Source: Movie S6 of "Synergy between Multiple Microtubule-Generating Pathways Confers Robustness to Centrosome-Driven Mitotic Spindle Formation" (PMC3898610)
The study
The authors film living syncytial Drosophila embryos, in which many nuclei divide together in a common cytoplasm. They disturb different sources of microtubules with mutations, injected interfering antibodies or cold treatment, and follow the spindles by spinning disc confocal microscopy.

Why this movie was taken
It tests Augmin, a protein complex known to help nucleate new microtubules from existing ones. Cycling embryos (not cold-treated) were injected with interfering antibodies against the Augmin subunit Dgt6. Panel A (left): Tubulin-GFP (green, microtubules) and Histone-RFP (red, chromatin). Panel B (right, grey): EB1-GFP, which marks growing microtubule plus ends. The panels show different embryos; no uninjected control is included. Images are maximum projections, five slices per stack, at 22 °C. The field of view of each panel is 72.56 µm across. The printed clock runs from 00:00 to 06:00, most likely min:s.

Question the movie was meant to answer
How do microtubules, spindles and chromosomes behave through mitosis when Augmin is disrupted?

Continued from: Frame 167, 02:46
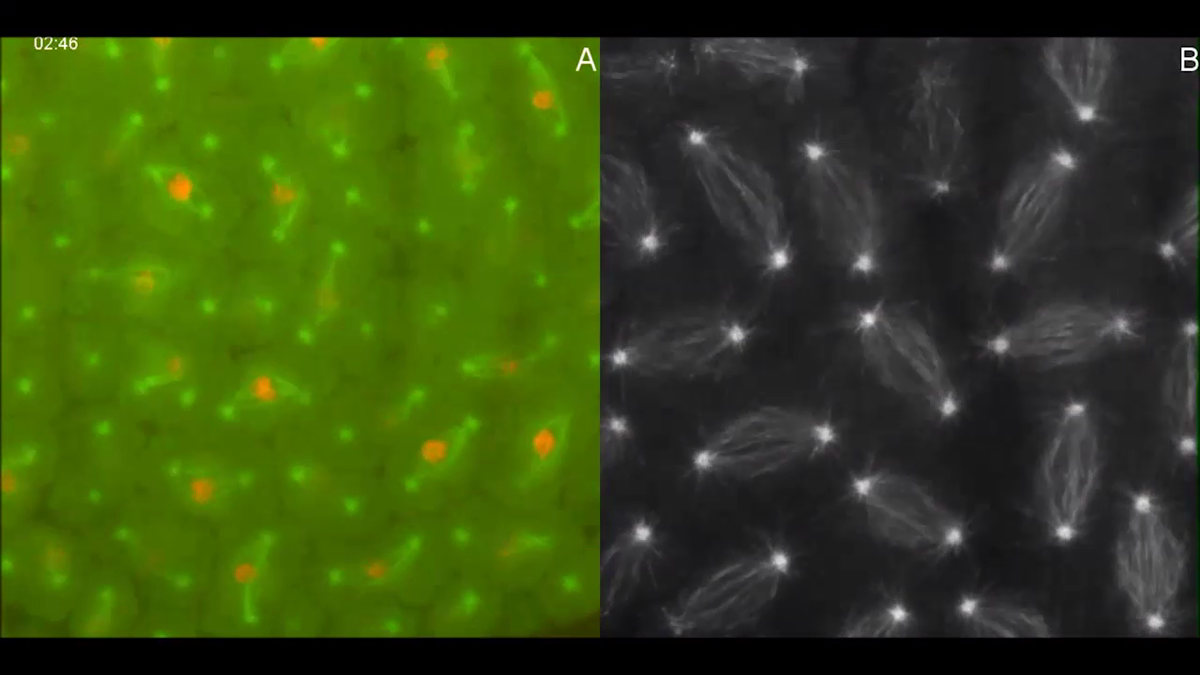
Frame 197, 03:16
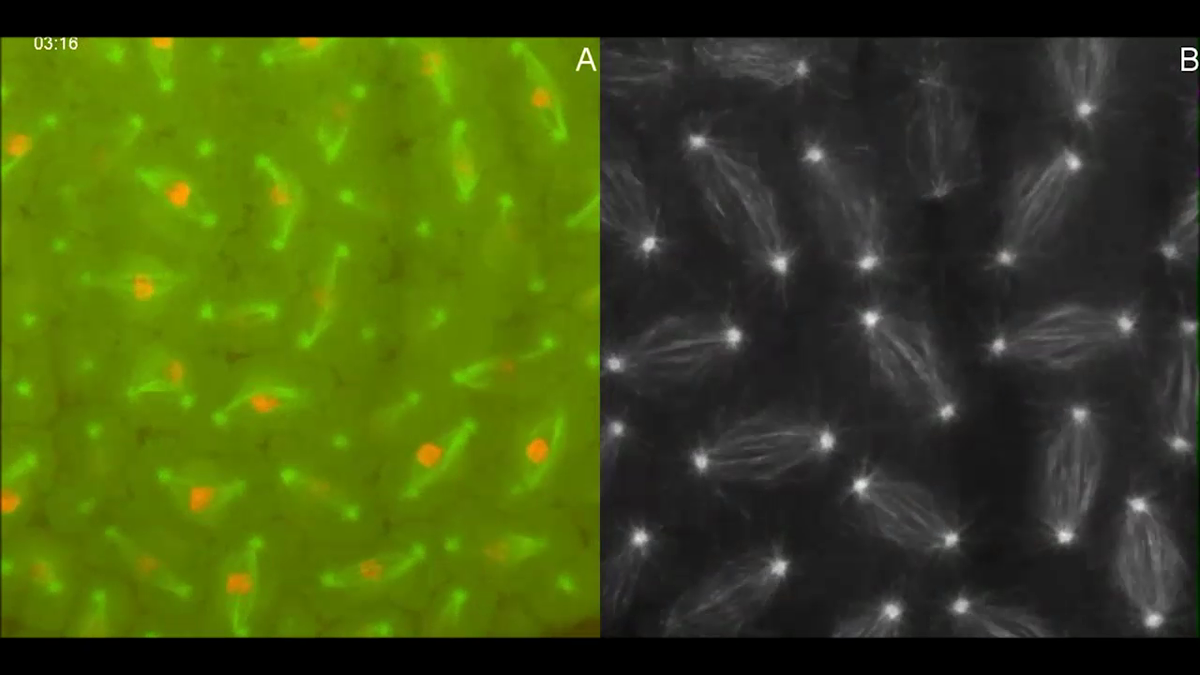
The spindles in the Tubulin-GFP embryo are becoming continuous, with bundles now linking many centrosome pairs that looked isolated at 02:46. One such pair gains its fibres gradually over the 30 seconds, with dim chromatin between the poles, so at least some of this is probably real assembly, although depth shifts still bring other spindles into view. Bipolarity is thus established here too.

Chromosome positioning remains abnormal. Several clumps sit against the outside of a bundle that arches past them, and they stay there throughout rather than moving onto the axis or spreading into a plate. Most microtubules may therefore run pole to pole, with too few robust kinetochore fibres to centre the chromosomes, as Augmin loss could cause. The clumping began earlier, however, and may itself hinder attachment.

The EB1 embryo's pole spacing averages about 15 µm with no consistent change, supporting a metaphase-like force balance. Growing ends still turn over along discrete tracks, and the gaps between them do not fill.

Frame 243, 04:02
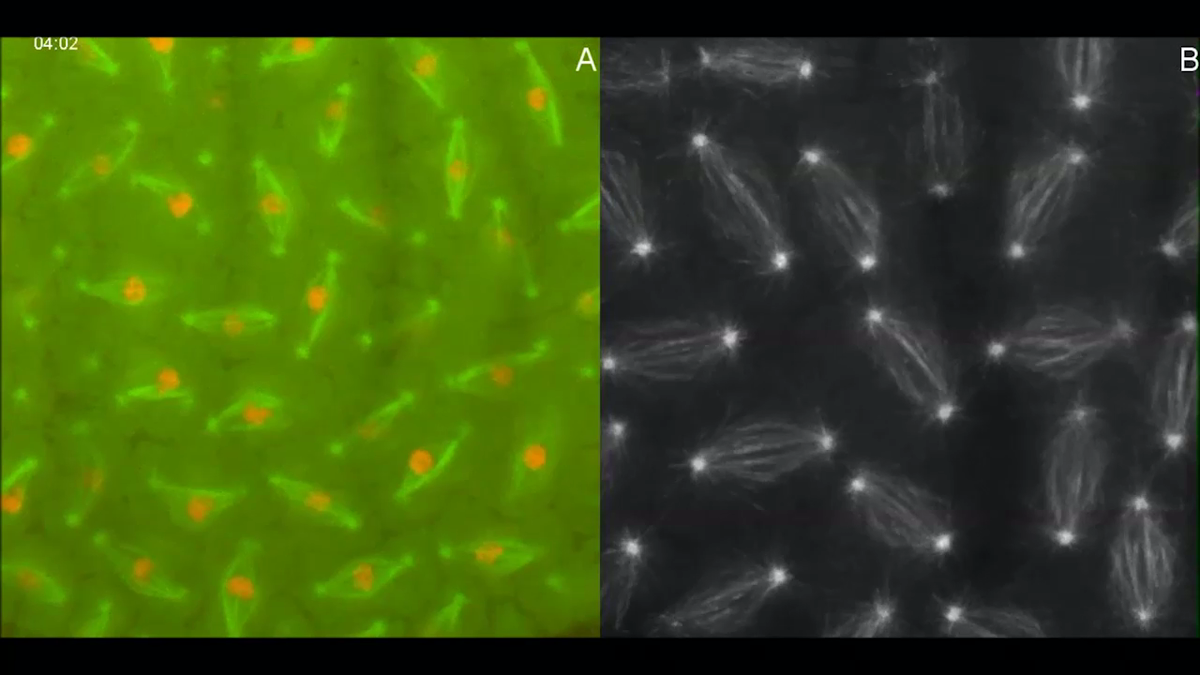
The spindles in the Tubulin-GFP embryo are filling out around their chromosomes, but without organising them into a plate. One spindle whose bundle had arched past its chromatin on one side gains fibres along the other by about 03:54, becoming lens-shaped with the clump inside. Another resolves into two bundles flanking dim chromatin. Growth and bundling probably contribute, although several chromatin clumps brighten at the same time, so nuclei moving into the imaged slices must explain part of this. The earlier view that bundles mostly bypass the chromatin was therefore too strong for some spindles.

Other clumps remain rounded and pressed against the outside of a bundle, so bipolarity and chromosome centring are separable here. Weak kinetochore fibres or the pre-existing clumping could each explain that failure.

The EB1 embryo's spindles keep their length, near 15 µm on average, while plus ends still turn over along discrete tracks. That fits continued force balance. Neither embryo shows anaphase about three minutes after its nuclei opened. In an undisturbed embryo of the same study, chromosomes form a plate within about half a minute and begin to separate after about two and a half minutes, so these nuclei are probably already delayed.

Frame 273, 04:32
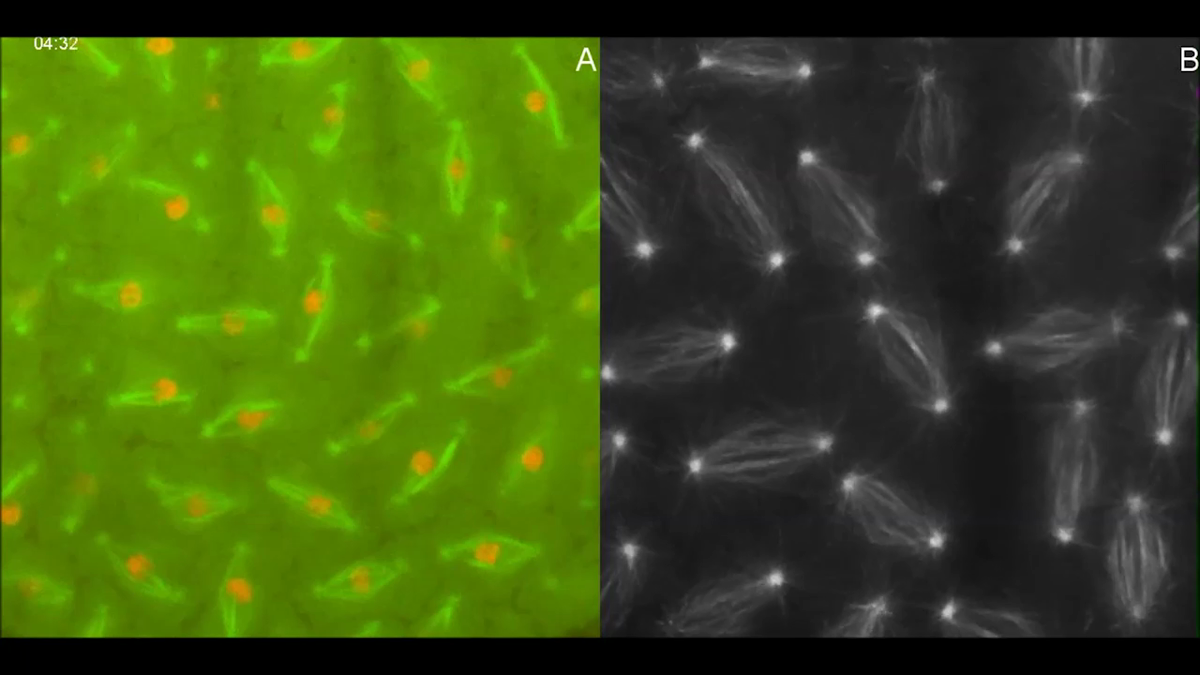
The spindles in the Tubulin-GFP embryo keep consolidating around their chromosomes, still without forming a plate. In one nucleus, the clump that sat beside an apparently one-sided bundle comes to lie against a continuous fibre joining both poles. Another nucleus gains a visible link to its second centrosome. A spindle whose fibres had arched past its chromatin now has bundles on either side. Its chromatin dims at the same time, so changing depth may have exposed some of these fibres, although capture and bundling probably contribute. Other clumps stay outside their bundle, so recovery of bipolarity has not rescued centring everywhere.

The EB1 embryo's spindles hold a metaphase-like steady state: pole spacing changes only by a few percent, with no consistent direction. Plus ends keep growing between these poles, so the balance is dynamic. One spindle separates into two prominent side tracks around a sparse interior, while others keep several tracks, consistent with continued bundling and limited internal nucleation. Anaphase has not begun visibly in either embryo.

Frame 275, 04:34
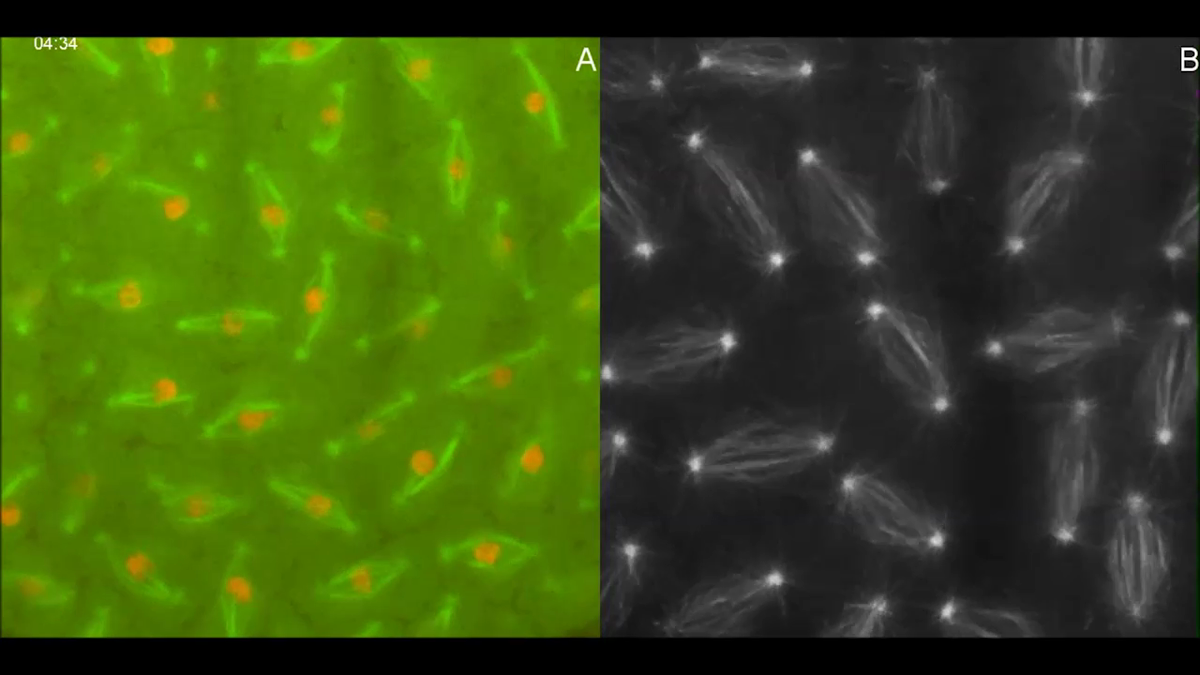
Neither embryo changes mitotic state over these two seconds: the spindles stay bipolar, and none begins anaphase. In the EB1 embryo, growing ends rearrange slightly along the same tracks while the poles hold their spacing. Plus ends in other fly spindles typically advance only a few tenths of a micrometre per second, so two seconds is enough to reshuffle individual ends but not to rebuild a bundle. The tracks probably persist because new ends keep following existing, crosslinked microtubules. The sparse spaces between them remain too.

In the Tubulin-GFP embryo, chromatin and spindles hold their places to within about 0.1 µm. Clumps outside their bundles keep the same position relative to the fibres, and those inside a spindle stay rounded. No fast centring movement is therefore under way, though two seconds is too short to rule out slow congression.

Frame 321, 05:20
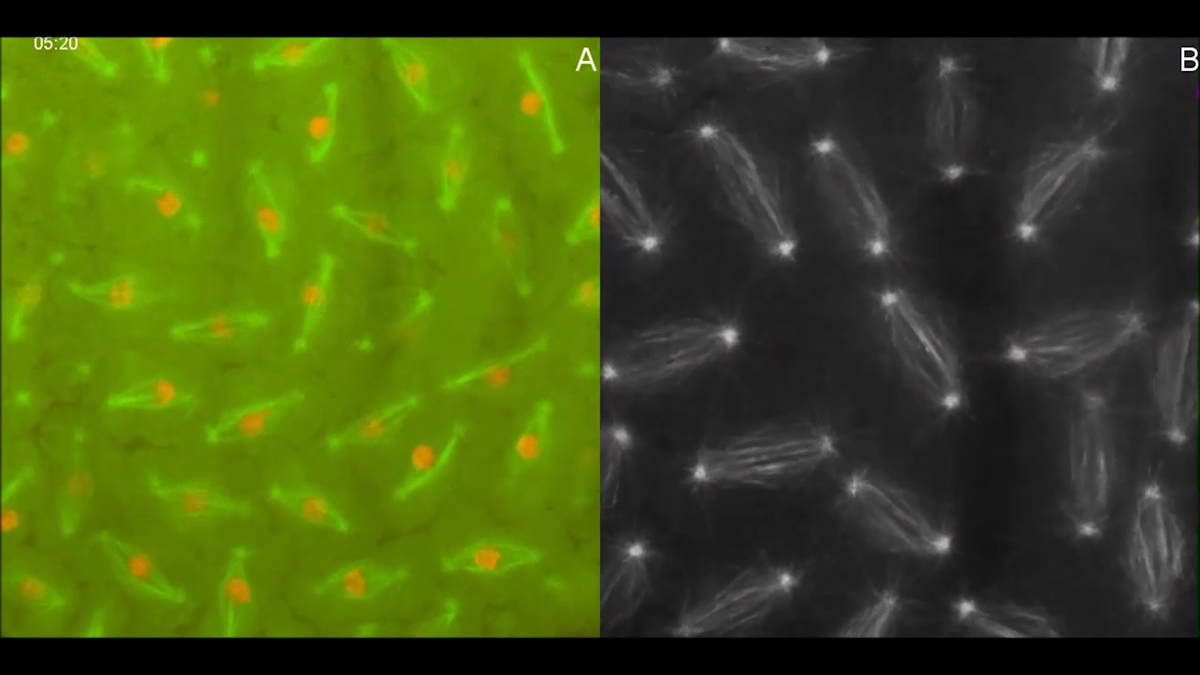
The EB1 embryo's spindles hold a metaphase-like length while their microtubule arrays become more compact. Pole spacing still averages about 14.5 µm: individual pairs lengthen or shorten by a few percent in no shared direction, so outward and inward forces remain roughly balanced. Over the same 46 seconds several spindles slim, and one bowed spindle pulls its side tracks in toward a single dominant bundle. Crosslinkers or motors zippering neighbouring microtubules together could do this, and so could loss of peripheral ends that are not being replaced; spindle rotation or tilt may also contribute.

In the Tubulin-GFP embryo, a few more spindles show continuous pole-to-pole fibres, yet chromatin stays rounded. Several clumps remain outside their bundle, and one lies more clearly beside its fibres than before. More than four minutes after the nuclear barrier began to open, bipolar spindles thus still lack visible plates, at a time when the undisturbed embryo of the same study has already separated its chromosomes. Persistently weak kinetochore attachment could hold back anaphase through the spindle checkpoint, although the early clumping is an alternative cause in this embryo.

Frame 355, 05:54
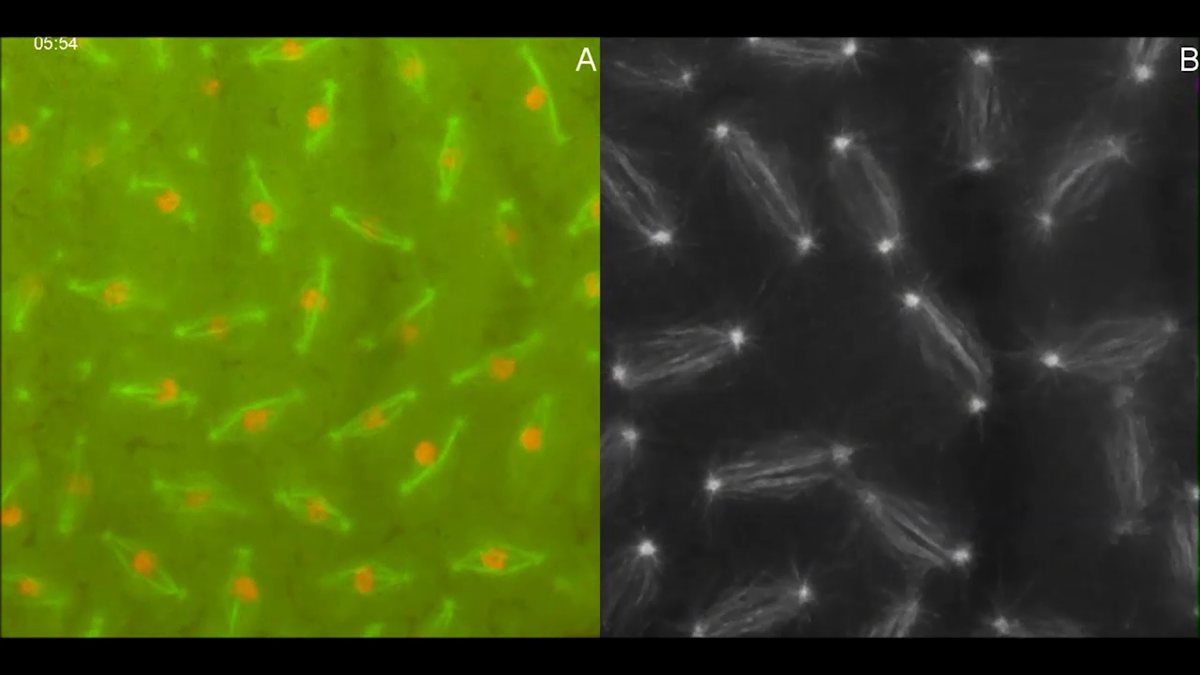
Both embryos remain bipolar without anaphase, about five minutes after their nuclear barriers began to open. That is roughly twice the time an undisturbed embryo of the same study needs to start anaphase, and mitosis takes about three minutes in cycles 10–12 and five in cycle 13 (PMC3813724), so the nuclei are delayed or arrested. The spindle checkpoint probably holds them. It is not labelled here, but in a companion movie the checkpoint protein Rod leaves kinetochores within about two minutes in one embryo and persists beyond five in the other, apparently the Dgt6-blocked one.

The EB1 embryo's pole pairs average about 14.5 µm, with no consistent trend beyond a few percent, so force balance persists as the spindles drift together. Their interiors still do not fill: one spindle sharpens into two side tracks around a clear central gap, while another keeps a dominant lateral bundle. Growing ends also briefly bridge the asters of two neighbouring spindles near 05:30, showing that centrosomal outgrowth still reaches far.

In the Tubulin-GFP embryo, one clump gains fibres toward its second centrosome, but chromatin stays rounded and several clumps remain beside their bundles. Its spindles are shorter, about 10.7 µm, and more crowded than the EB1 embryo's, probably reflecting a later nuclear cycle, so length differences between the two should not be attributed to Augmin.

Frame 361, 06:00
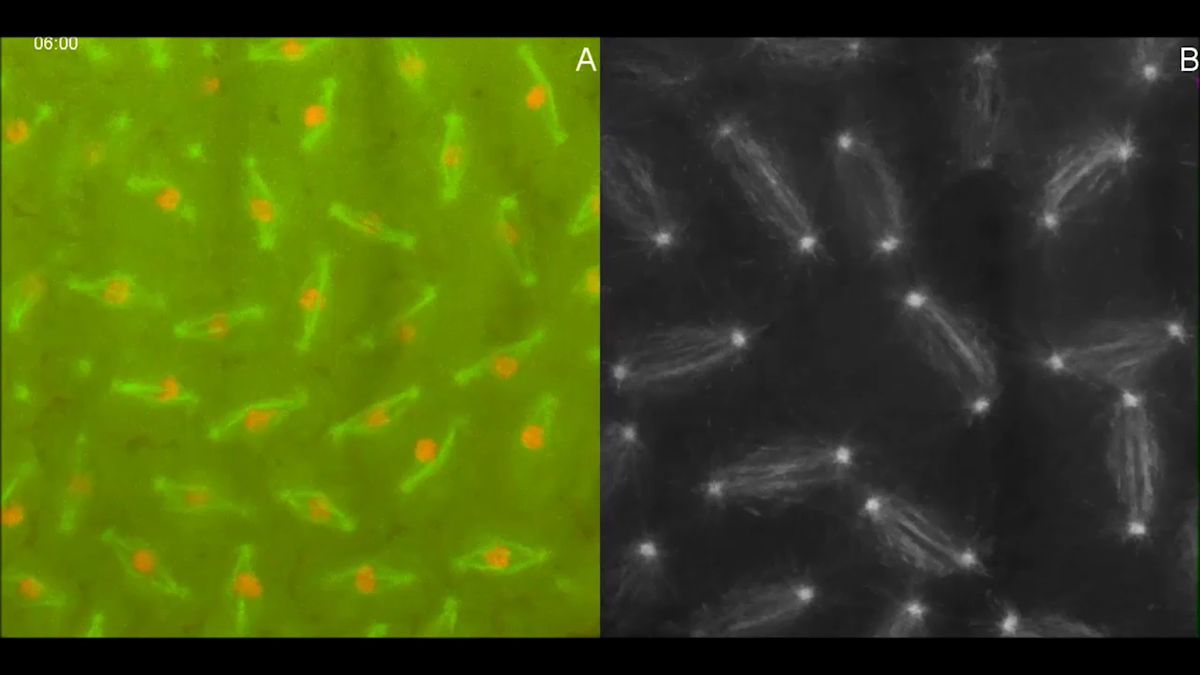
Neither embryo leaves its metaphase-like state in these last six seconds: spindles stay bipolar, and no chromatin or pole pair begins anaphase. In the EB1 embryo, several faint poles sharpen at the final time point while others dim, so the imaged depth has shifted rather than centrosomes suddenly gaining growing ends. The view confirms focused poles at both ends of spindles that had looked weak at one or both, with spacing essentially unchanged.

The spindle described at 05:54 as two tracks around a clear gap now shows several tracks, and the dominant lateral bundle looks less exclusive. Individual gaps therefore partly reflect imaging depth. The overall thinness does not: averaged over nine spindles, the body still has only about a quarter of the poles' EB1 brightness, below the 40–50% of undisturbed metaphase spindles in the same study.

In the Tubulin-GFP embryo, chromatin remains rounded, and several clumps still lie beside their bundles. Centrosomes and any remaining pathways thus sustain bipolar spindles after anti-Dgt6 injection, without visible alignment or segregation. Thin spindles, weak kinetochore fibres and a checkpoint delay fit loss of Augmin. The rounded clumping is less easily attributed to it, because it came before spindle assembly.

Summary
In the syncytial embryo, nuclei share cytoplasm, and paired centrosomes supply microtubules that enter each nuclear space once its envelope becomes permeable. At 00:00 both embryos are in prophase: nuclei exclude tubulin or EB1-labelled ends, asters grow outside them, and chromatin already forms compact clumps. From about 00:44 the barrier fails, spreading from one side in both embryos. In the EB1 embryo the poles, steady near 11.2 µm, then move apart; most pairs are joined by spindles at 01:30, reach about 14.5 µm by 02:32, and hold 14.5–14.8 µm while plus ends turn over, as expected from balanced outward and inward forces. The Tubulin-GFP embryo first gathers tubulin in diffuse discs, builds fibres from about 02:06, and has many bipolar spindles by 04:32. Its chromatin tightens but stays rounded, sometimes beside its bundle. At 06:00 neither embryo shows anaphase. Centrosomes and any remaining pathways therefore sustain bipolarity, but chromosome alignment is not seen.

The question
The movie largely answers it when set beside the study's undisturbed embryos. After anti-Dgt6 injection, asters persist (00:00) and bipolar spindles assemble (01:30 in the EB1 embryo, 02:46–04:32 in the Tubulin-GFP embryo). Undisturbed embryos build dense tubulin spindles and a plate within about half a minute and start anaphase after about two and a half; here no plate or segregation appears five minutes after the nuclei open. Spindle bodies stay thin, at 15–30% of pole EB1 brightness against 40–50% in undisturbed metaphase, which supports reduced internal nucleation. Checkpoint delay is likely, since Rod persists on kinetochores in a companion movie. These are comparisons of single embryos without an injected control, focus shifts change some gaps, and kinetochore fibres are not measured. The clumped chromatin came before the spindle, so it should not be assigned to Augmin alone.

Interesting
Chromatin is clumped at 00:00, leaving most of each nucleus empty, before microtubules enter. Spindle failure in this mitosis cannot have caused this. In cold-treated, Dgt6-blocked embryos of the same study, chromatin fills much of the nucleus and resolves into strands, so blocking Dgt6 need not produce clumps; embryo damage or an earlier defective cycle might. The observation is firm, its cause unknown. Filming from the preceding interphase with control antibody, and labelling lamin and DNA damage, would test it.

Tubulin forms discs 5–10% brighter than the surrounding cytoplasm at 01:30, before fibres are obvious. The remnant envelope region may concentrate tubulin for assembly. I am fairly confident of the enrichment, less of its role. Colchicine would show whether it needs polymer; photobleaching and an inert fluorescent protein would test retention and specificity.

Nuclear permeability crosses the Tubulin-GFP embryo in about 20 seconds, with nuclei half-filled from about 00:44 to 01:04. This probably follows Cdk1 activation, though a mechanical signal (PMC3813724), injection or uneven depth could contribute. A Cdk1 sensor with an inert nuclear-exclusion marker, and varied injection sites, would separate these.

